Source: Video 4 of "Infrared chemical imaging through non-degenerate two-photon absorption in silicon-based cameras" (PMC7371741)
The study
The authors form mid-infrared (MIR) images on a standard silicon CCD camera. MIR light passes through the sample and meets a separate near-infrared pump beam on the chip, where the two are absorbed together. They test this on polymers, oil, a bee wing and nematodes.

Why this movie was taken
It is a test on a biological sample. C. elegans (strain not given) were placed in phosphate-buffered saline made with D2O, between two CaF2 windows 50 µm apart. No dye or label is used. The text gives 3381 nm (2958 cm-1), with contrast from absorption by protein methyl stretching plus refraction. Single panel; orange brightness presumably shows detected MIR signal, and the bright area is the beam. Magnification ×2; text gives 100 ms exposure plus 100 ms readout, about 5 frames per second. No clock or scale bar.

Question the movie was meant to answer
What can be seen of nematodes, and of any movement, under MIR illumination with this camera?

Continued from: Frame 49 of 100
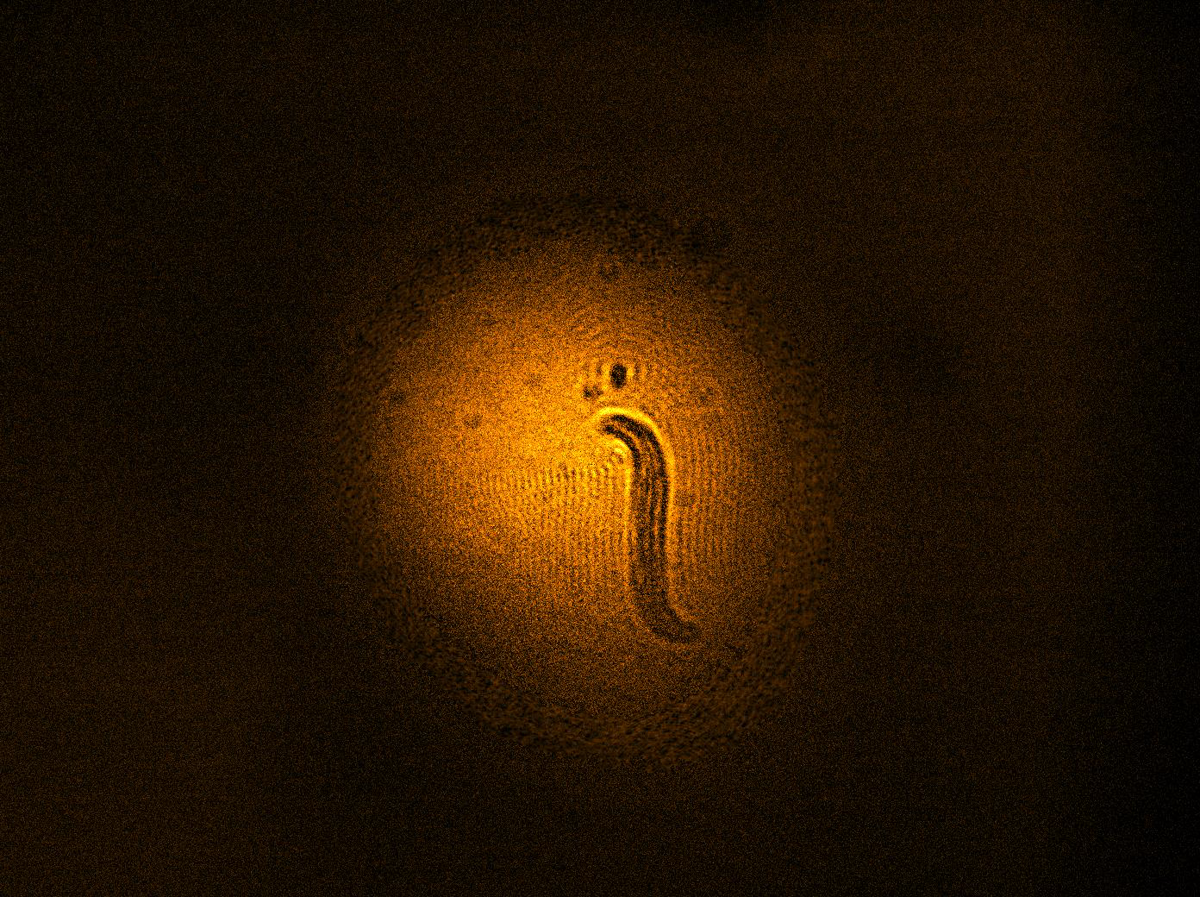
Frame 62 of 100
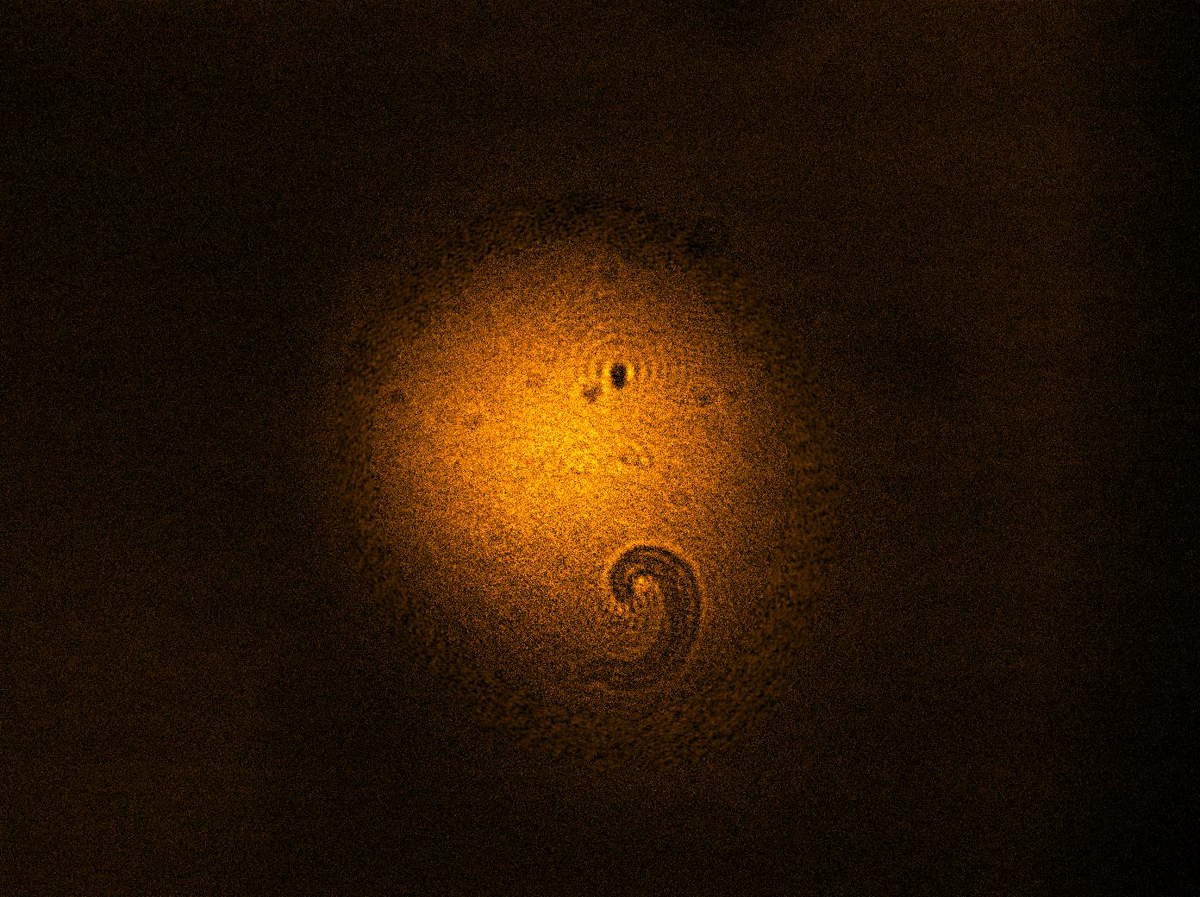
The worm keeps moving away from the fixed spot, but its bends no longer form one clean travelling wave. Over 2.6 s the trailing side withdraws by nearly five body widths while the leading end advances by about one and a half before turning sideways. The body's centre shifts by about three body widths, so much of this is net movement and the rest is the body gathering into a curl.

In the first 0.4 s the trailing bend runs off the body and the leading bend deepens, as the earlier wave predicts. That opposite bend then moves toward mid-body, but flattens by about 1.8 s as the leading end flexes the other way, so propagation probably fades there. The body nevertheless keeps travelling at about 0.1 body length per second, so some of the movement may be drift rather than thrust.

Meanwhile the trailing end swings to one side and back within 0.8 s, then tightens into a hook. Such quick, local flexion suits a head under its own motor control, tentatively favouring reversal ending in a deep head bend. A tail curl remains possible.

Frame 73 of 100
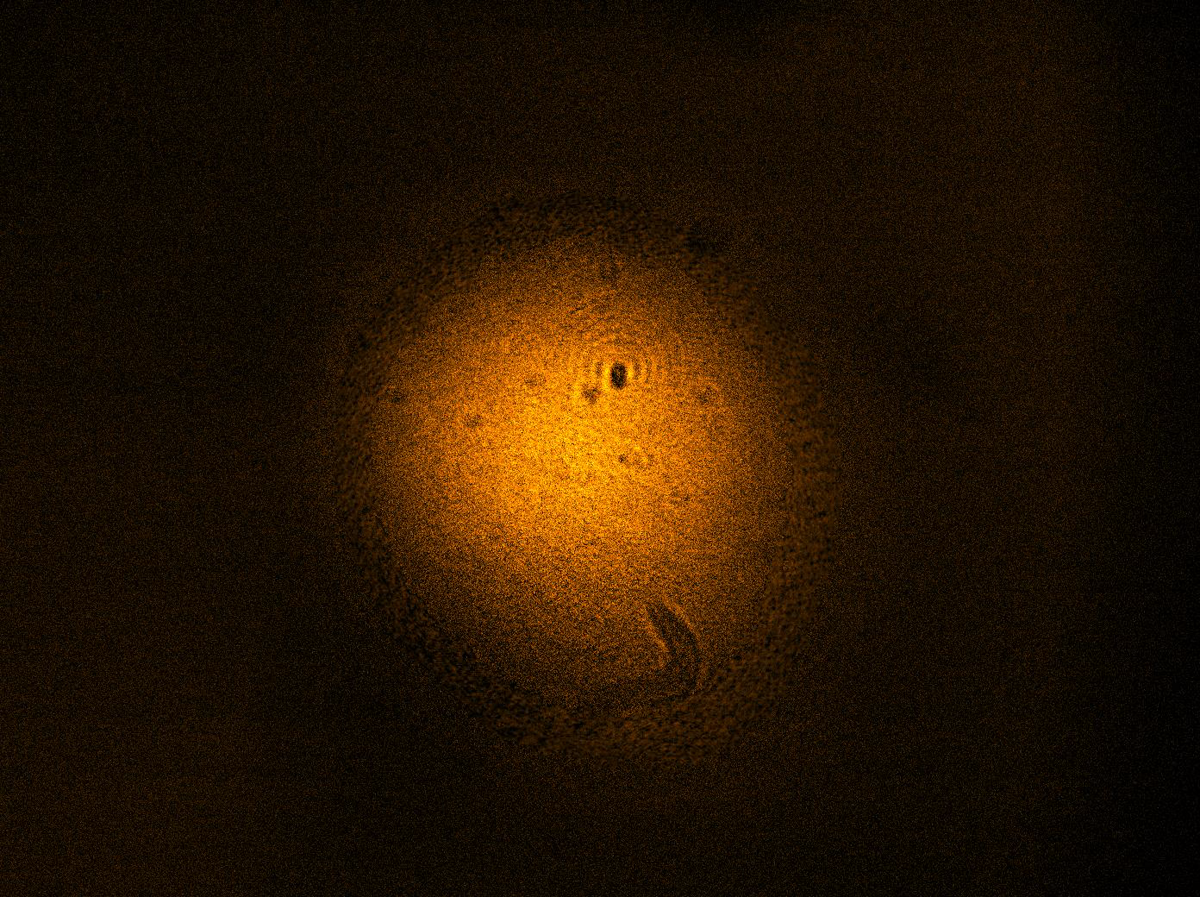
The worm closes into a near-ring, then releases its deep curl and withdraws further from the fixed spot, with the hooked end still trailing. The trailing end first tightens into a spiral and shifts about one body width away over 0.8 s, so contraction probably persists on its inner side. By about 0.6 s the dim leading end also curls inward toward it, then swings back out by about 1.2 s. The trailing end uncurls over about 1 s and swings outward until nearly straight, fastest near the end, as that muscle relaxes and opposing muscle or cuticle recoil extends it.

A sharp bend remains nearer mid-body. In the last 0.4 s it stays nearly in place while the trailing end draws about one body width toward it, as if the body were sliding through its own bend. That suits thrust toward the leading end, although sinking into poorer light could exaggerate the shortening.

The last note's idea of a reversal ending in a head bend is weakened, because the hooked end has not taken the lead. It may be a tail in forward movement or a head in continued reversal.

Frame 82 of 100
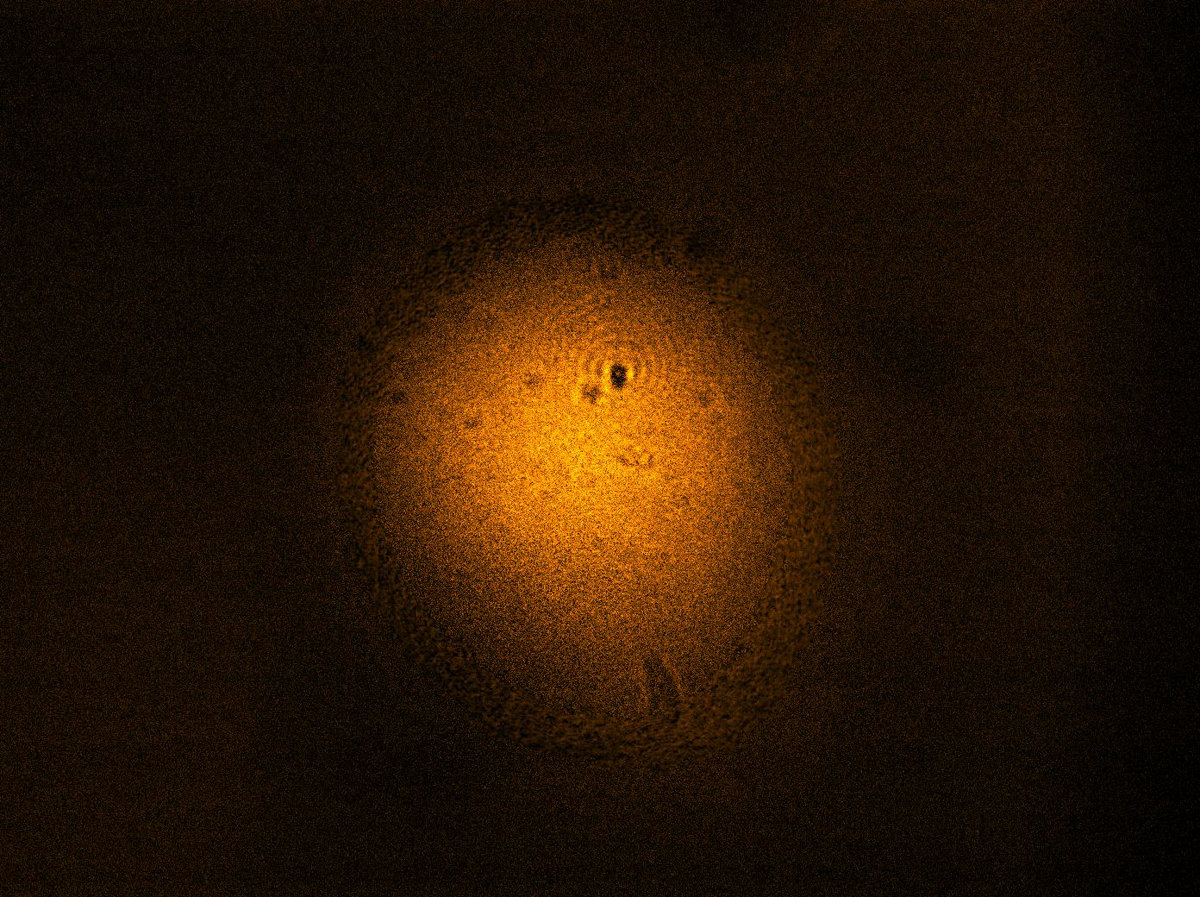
The worm propels itself toward its dim leading end by running the sharp bend off its trailing end. Over the first 0.4 s the trailing end curls into the concave side of that bend. By 0.8 s most of the hook has gone, leaving only a small curl at the tip, and by about 1 s the visible stretch is nearly straight. The apex stays roughly in place at first while the body draws through it, so contraction is probably being handed to muscle ever closer to the tip as the earlier segments relax.

The tip then swings the other way within about 0.4 s, perhaps starting the next half-cycle, although recoil or a turn of the body beyond view could also swing it. It ends nearly two body widths further from the fixed particles, which supports real withdrawal over the earlier alternative of apparent shortening in poor light.

Waves running from leader to trailer now fit the motion again, but a forward-moving worm trailing its tail and a reversing one trailing its head would both look like this.

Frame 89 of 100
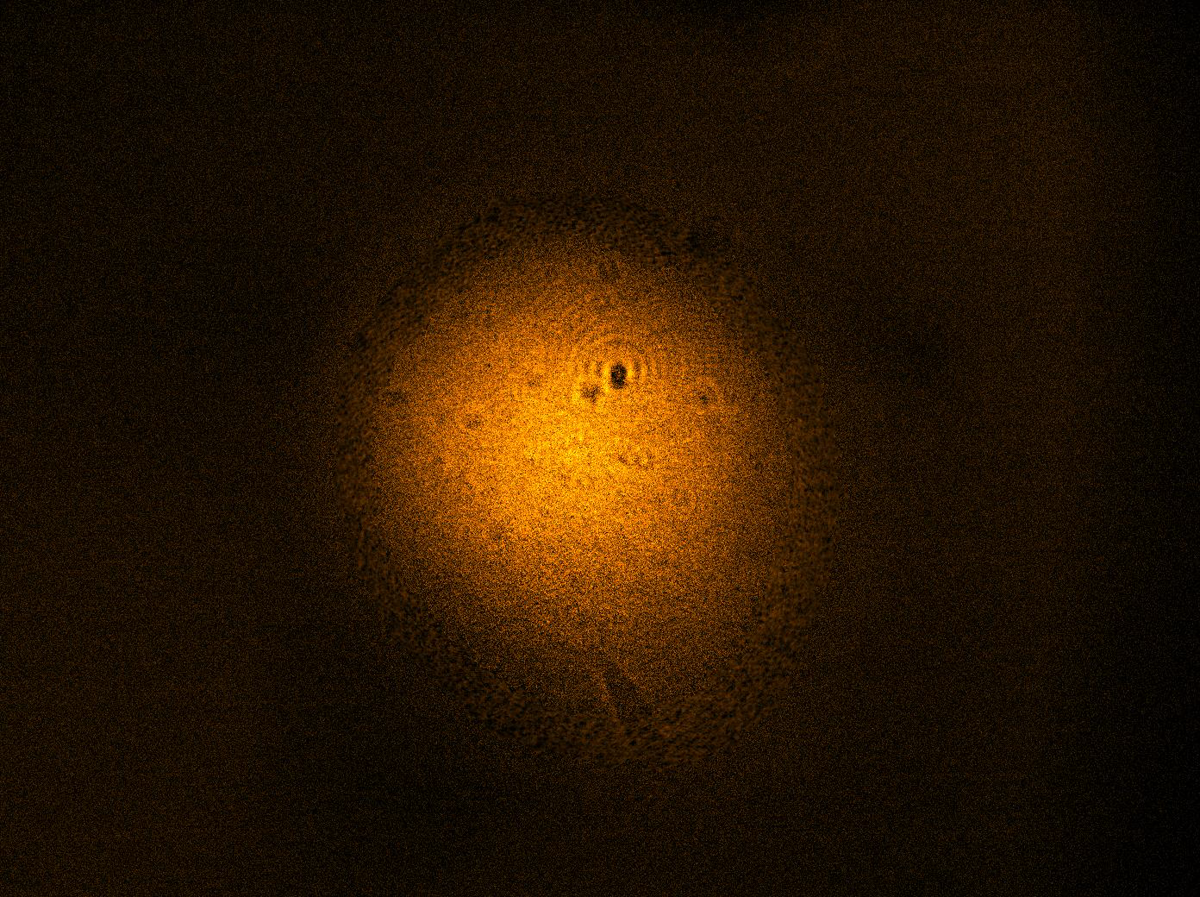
The worm keeps flexing its trailing end, but withdrawal from the particles stalls, so this movement yields little further thrust. Over the first 0.4–0.6 s the visible end draws back by roughly half a body width and looks shorter and blunter. By about 1 s it extends again, then sweeps sideways until it points obliquely, about one to two body widths from its starting line. Its final distance from the particles has barely changed, and they stay put.

Muscle along one side of this end has probably contracted as the opposite strip relaxed, continuing the alternation of undulation. The early shortening may be a brief curl, a tilt out of focus, or a pull from the body beyond the light, where the rest of any wave is hidden.

The end now looks pointed, but this does not identify a tail: earlier, in better light, both ends of this worm tapered alike, and dim light or tilt can sharpen the outline.

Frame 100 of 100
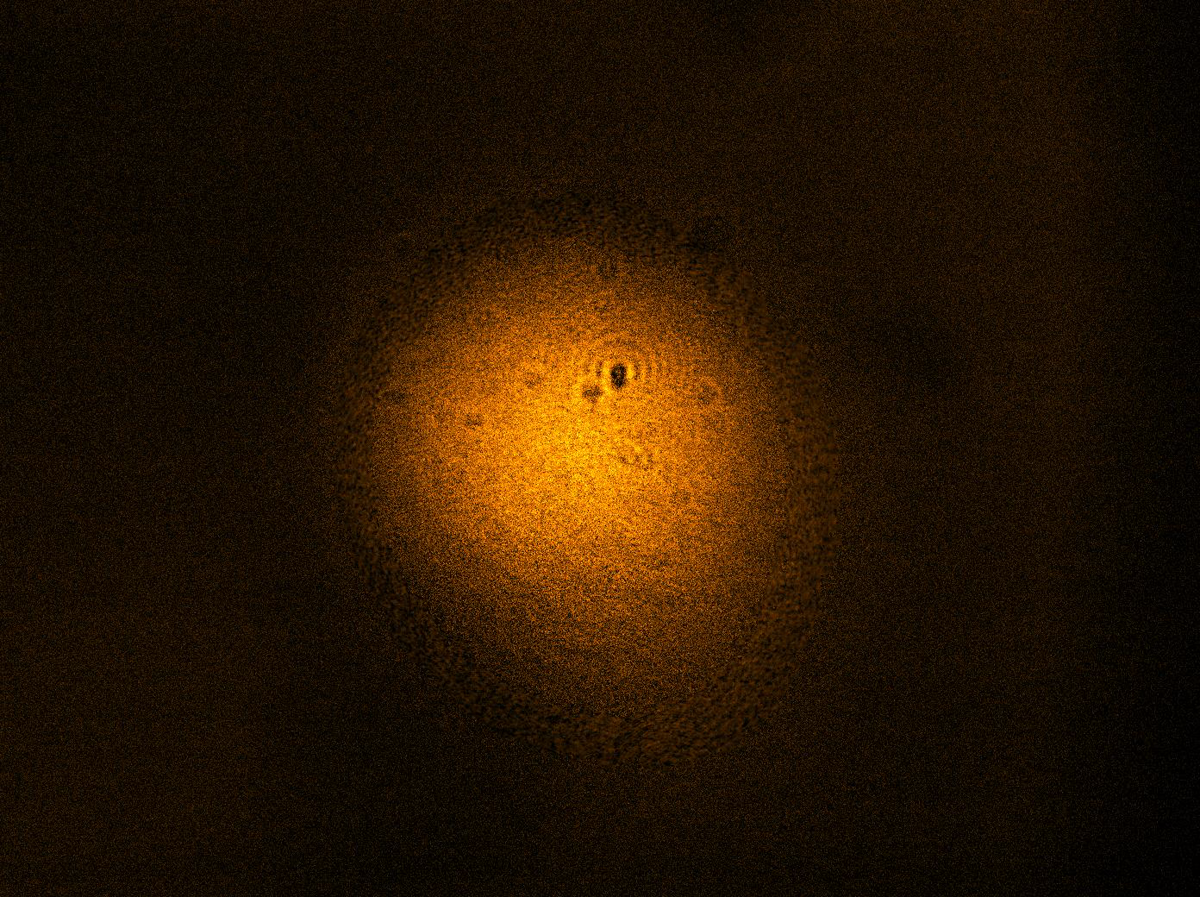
The worm pulls its trailing end out of the illuminated buffer, so the stall in the previous note was only a pause. The end withdraws by a little under one body width in the first 0.4 s, still oblique, and is gone by about 0.8 s. It does not return in the remaining 1.4 s, so the animal has probably moved on rather than curled briefly out of view.

Thrust presumably came from bending waves in the body beyond the light, where alternating dorsal and ventral contraction cannot be seen, but a slow drift of the body could also have carried the last piece out. The particles left in the beam stay put; most are stuck to the chamber, so they show a steady chamber more surely than still liquid.

Leaving with this end last fits forward movement with the tail trailing or a sustained reversal with the head trailing. Head identity therefore stays unproven. The empty beam shows no lasting trace of the worm, which supports reading the moving dark shape as the body's own absorption and refraction.

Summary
*C. elegans* swims by contracting dorsal muscle against relaxed ventral muscle, then alternating, in bends handed along a pressurised, elastic body. Here one worm, almost wholly in the beam from the first frame, reshaped repeatedly, crossed and left on the far side. From 0 to 2 s it slid tip-first by about one body length every 8 s. From about 0.8 s its rear end began bends that ran toward the leading tip, on alternating sides about every 2 s, so a full cycle took about 4 s. That rear end folded beside the body around 4.6 s, curled the opposite way (5.2–6.0 s) and folded again at 7.0 s. Between about 7.5 and 8 s the wave direction reversed: bends now began at the former tip, which led as the worm uncoiled and moved clear of a fixed spot by 9.6 s. Deep curls of the trailing end followed (about 12–15 s), then withdrawal, a pause near 17 s and disappearance by about 18.4 s. The head was never securely identified.

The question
The movie answers the question partly. It clearly shows a live, unlabelled nematode's outline, bending and travel at about 5 frames per second, well enough to follow both ends through most of the movie: frames 1 and 13 show the straight body and the S, frame 27 a deep fold, frame 49 the worm clear of the spot, and frame 100 the emptied beam. The shape vanishes with the worm while particles remain, so the contrast belongs to the animal. Internal anatomy is not resolved, because lengthwise bands mix with refraction fringes. Pharynx, gut and gonad cannot be assigned, and the two ends taper alike, so neither can be named head. One wavelength also cannot separate protein absorption from lipid absorption or refraction. Behaviour beyond the beam is unseen.

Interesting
1. The worm undulates slowly, one cycle per 4 s against roughly one to two per second in free liquid. Confinement, the D2O buffer, heating or poor health could slow it; in other work, raising the external resistance gradually lowers bending frequency [PMC4277086]. I am confident of the slowness, which rests on three successive bends from the same end (starting near frames 5, 15 and 25). Vary chamber depth, D2O content and MIR power, with a visible-light control.

2. The wave direction reverses between frames 38 and 40. The ends touch the body in the fold but do not cross it, so I am fairly confident that this is a real switch, probably between the A-type and B-type motor programmes [PMC5780044]. Whether it is from reversal to forward or the opposite is open. Mark the head with a pharyngeal reporter and image A- and B-type motor-neuron calcium.

3. The body moves the same way whichever direction its waves run: about 0.06 body lengths per second against the expected thrust (frames 15–36), and about 0.13 with it (frames 40–66). A passive drift may therefore add to swimming. Worms have a density near 1.07 g/mL and rise in denser liquid [PMC8439010], and D2O buffer is denser, so buoyancy is possible if the chamber stood upright; its orientation is not given. Most marks are stuck to the chamber and do not report flow, though the few loose particles barely moved. Use tracer beads, a dead worm and a rotated chamber.

4. Deep folds form on both sides with little displacement (frames 24–36). This could be an escape or exploratory response, or slipping in a poorly gripping gap. I am confident of the folds, not the cause. Omega turns are usually ventral, so mark the vulva, and compare beam on with beam off and worms defective in heat sensing.

